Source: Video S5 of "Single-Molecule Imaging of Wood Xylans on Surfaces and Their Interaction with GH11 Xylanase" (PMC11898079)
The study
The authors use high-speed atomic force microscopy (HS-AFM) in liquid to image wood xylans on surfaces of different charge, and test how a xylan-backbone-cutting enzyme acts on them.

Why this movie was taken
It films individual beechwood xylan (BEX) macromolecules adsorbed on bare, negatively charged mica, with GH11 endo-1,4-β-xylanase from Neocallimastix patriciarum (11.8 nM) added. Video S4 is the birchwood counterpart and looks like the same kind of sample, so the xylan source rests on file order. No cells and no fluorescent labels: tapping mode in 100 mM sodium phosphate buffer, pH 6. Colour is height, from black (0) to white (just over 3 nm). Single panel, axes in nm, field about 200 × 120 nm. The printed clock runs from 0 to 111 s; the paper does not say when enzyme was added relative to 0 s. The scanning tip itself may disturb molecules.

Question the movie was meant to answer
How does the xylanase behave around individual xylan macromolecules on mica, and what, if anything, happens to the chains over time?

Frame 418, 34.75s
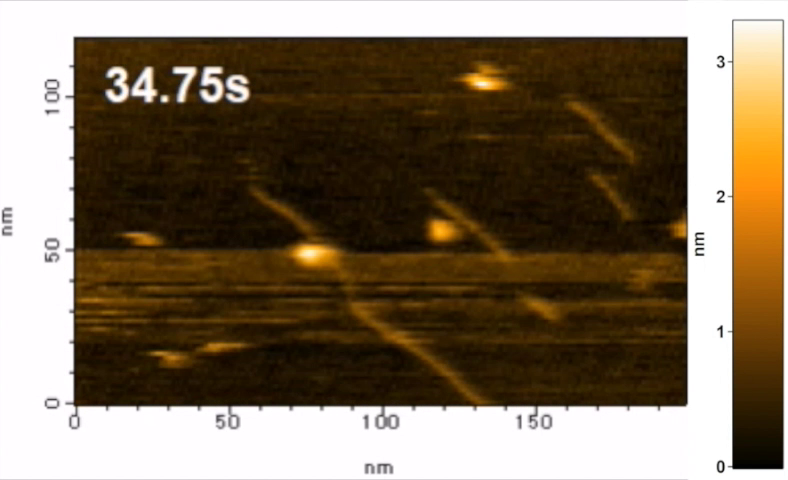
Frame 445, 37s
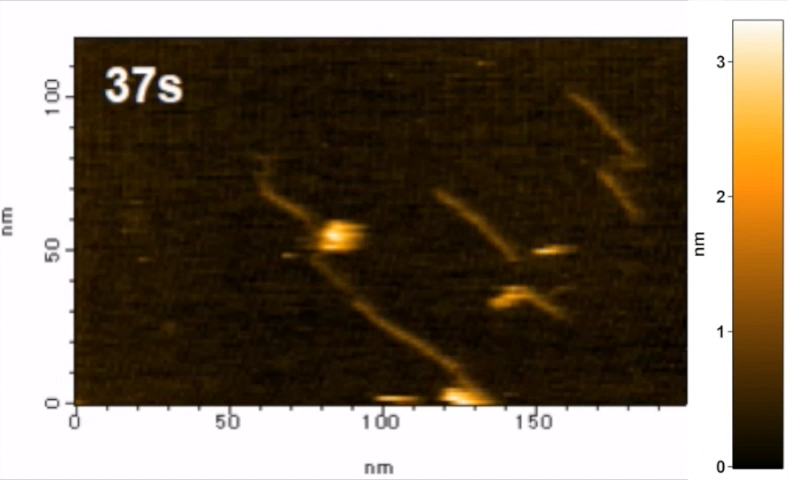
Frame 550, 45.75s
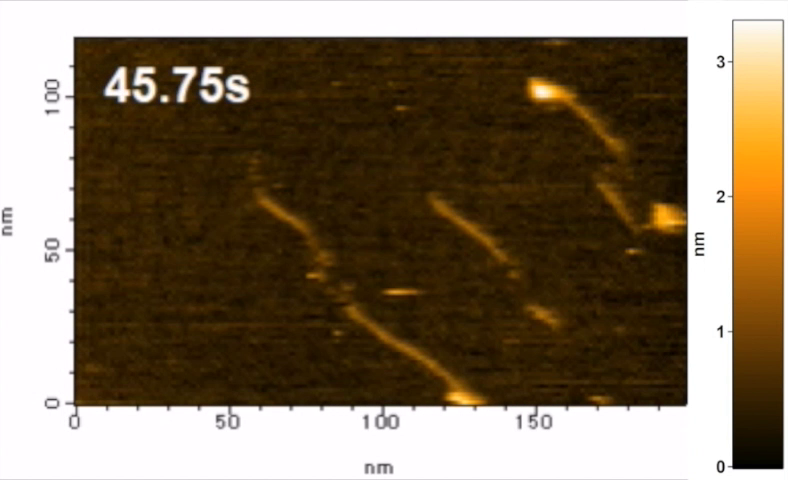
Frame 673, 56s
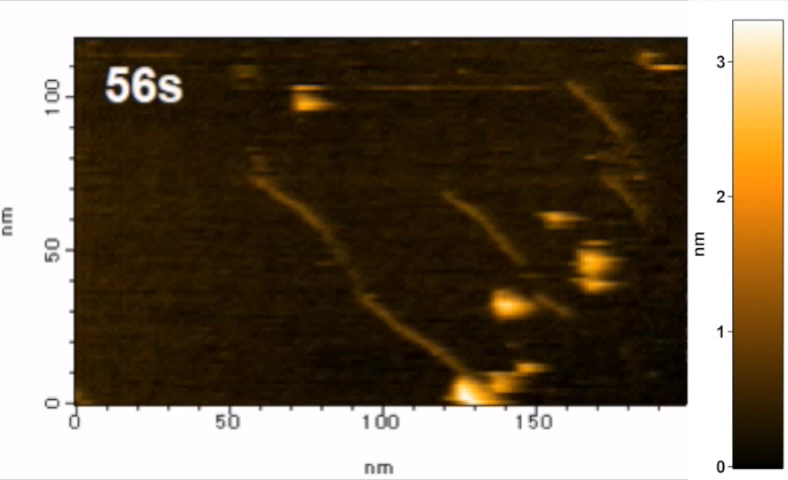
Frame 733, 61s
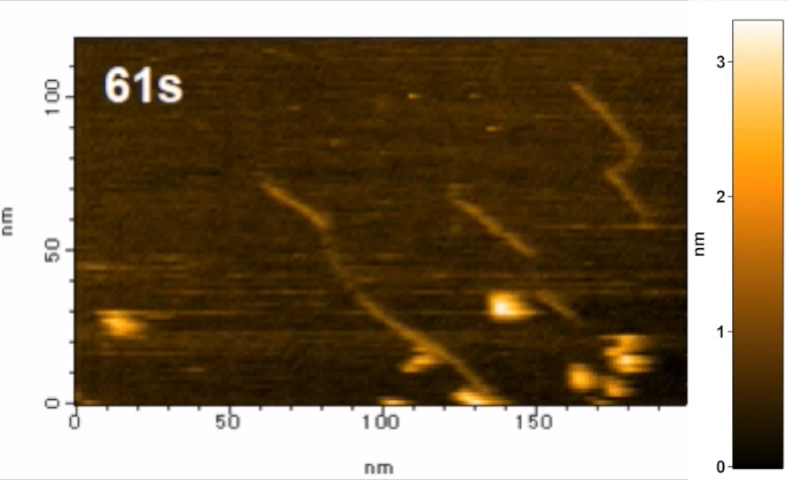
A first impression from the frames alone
Upper segment of the far chain shortens in discrete steps while sliding along its own line and staying linked to its partner. Frames: the segment falls from about 38 nm to 30 nm (near 27.5 s), 27 nm (by about 48 s) and 24 nm (after 69.5 s). Enzymes lie on or at it just before the first and last steps. It also slides about 8 nm along its own axis, and a looped or zigzag link to the lower segment keeps reappearing (49, 61, 63.5, 94.5, 98.25, 110.5 s). Inference: either xylanase removes pieces of about 6-8 nm, or the chain reptates in its adsorbed track and feeds contour into the loosely held link. Sliding plus a persistent link favours reptation, which would mean that apparent shortening of adsorbed polysaccharide need not report hydrolysis. The steps and the timing of two of them after contact remain unexplained.

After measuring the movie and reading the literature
A folded xylan chain loses one arm stepwise
One wood-sugar chain lying on mica loses about a third of the visible length of one straight arm, mostly in three abrupt drops, while its two outer ends move apart and a link between its arms is still seen, which fits a fold coming loose better than an enzyme trimming it, although where the missing length goes was not shown.

The decisive test came out unclear to unfavourable, so it comes first. If the lost arm length simply moves into the link, total contour should be conserved. Visible contour falls from about 80 to 60 nm and recovers only partly; the gap across the link lengthens at 1 of 3 drops; summed height is too noisy to settle it. Any hidden slack is inferred.

What is seen is solid for one chain of the three main ones. It is a Z: an upper straight arm, a link, and a lower straight arm. After height conversion and registration on the other two chains, the upper arm falls from about 36 to 28.5 nm near 27.75 s, to about 24.5 nm near 48.5 s and about 22 nm across 67-69 s. There is gradual recession and some regrowth between. The middle chain shows no such drops. The early arm lies close to the field edge, so its first length is a lower bound.

The end that retreats is the inner one, beside the link. The outer tips move apart: their distance, which needs no drift correction, rises unevenly from 42.6 to about 55 nm. But sliding and shortening are largely separate events. The outer tip hardly moves at the three drops, and its one clear jump, near 39 s, makes the arm longer. The reader's "slides along its own axis" is therefore partly growth of the outer end. A link is still seen after every drop, though it fades: a simple filter calls it clear in 99 of 286 scans after 30 s and 14 of 147 after 72 s.

My best reading, at about 55%, is one folded chain whose arm detaches from its inner end into a mobile loop while its outer ends creep outward. Initial thickening of the inner end suggests a doubled strand, but disappears before the first drop. Two touching molecules (20%) and enzyme cleavage (15%) remain. Cleavage at the inner end should separate the arms, and enzyme contact before drops is no more than chance allows (2 of 3, about 0.24).

The cause is untested. In no-enzyme S2, chains slide and folded tails collapse, so motion needs no enzyme, but 0 of 3 other movies repeated the stepwise loss.

The paper reports no cleavage and tip-moved segments, without following this chain. Loops that change the traced length of single chains on mica are known for synthetic polymers. What is left as new is one measured case.

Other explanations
1. Xylanase removes pieces (about 15%). For: enzyme at or beside the chain at 3 of 3 drops; visible contour does not fully return; a lasting drop without link lengthening (2 of 3) is what cleavage predicts. Against: a cut at the inner, linked end should part the arms, yet a link is seen later; the paper reports no cleavage. Contact timing: 32% of scans have contact with the arm axis in the preceding second; 2 of 3 drops do (chance of at least 2 of 3 about 0.24).

2. Two molecules touching at the hook (about 20%). For: at 1-17 s the hook meets the flank of the upper arm, not clearly its end; the link is clear in only 14 of 147 scans after 72 s; contour would not need to be conserved. Against: the gap is bridged from inner end to inner end in single scans at widely spaced times.

3. Drift, edge or threshold artefact (about 5% for the drops). Before 25 s the inner end lies a few nm from the field edge and meets it at 0 s, so early length is a lower bound. The first drop is inside the field, far above scatter and lasting; the second and third (about 4 and 3 nm) are nearer the scatter.

4. Tip force: a possible cause of detachment, not an alternative to it. Suspected by the paper; HS-AFM tips can disrupt biotin-streptavidin. Untested here.

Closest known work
NEAREST, PMC11898079 (source, opened): same movie; mobile segments, trains/loops/tails, no cleavage. Left as new: following one chain and measuring stepwise arm loss with its outer ends moving apart.
PMC6143511 (opened passages): AFM video of single SBR chains on mica in oil; mobile strands between anchors, chain length varying (sd 17.2 nm of 140 nm unmodified; 2.84 nm of 142 nm functionalized). Same kind: traced length of an adsorbed chain changes without chemistry. Differs: synthetic rubber, oil, no folded arm lost in steps, no enzyme.
PMC7708982 (opened passages): single PMMA chains on mica, traced length well below stretched length, attributed to loops; loops become trains on heating. Same: loops hide contour. Differs: temperature series in air, opposite direction.
PMC7496922 (opened passages): tip effects in HS-AFM; bears only on cause.
PMC11476711 and PMC6269522: search openings only, not opened.

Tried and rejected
Contour by least-cost tracing: not conserved in what is visible; shortest paths underestimate a blurred loop; some lower-arm lengths include blobs. Summed height: 114-176 nm3 for the far chain with no clean trend, middle chain 128-158; undecided, few blob-free late scans. Initial doubling: excess vanishes before the first drop. No-enzyme kymographs: S1 lanes fade together after about 8 s, probably lost tracking; most S2 lanes failed from crowding; A and I slide rigidly and could include residual drift; lane F and the folded tails collapse but the field edge crops them late (after about 25 s). Enzyme contact: not significant. Drift tracking failed near 103 s and was redone. Searches found no closer case in the open subset, which is not proof of absence. Not run: dead enzyme, force series (no such movies).

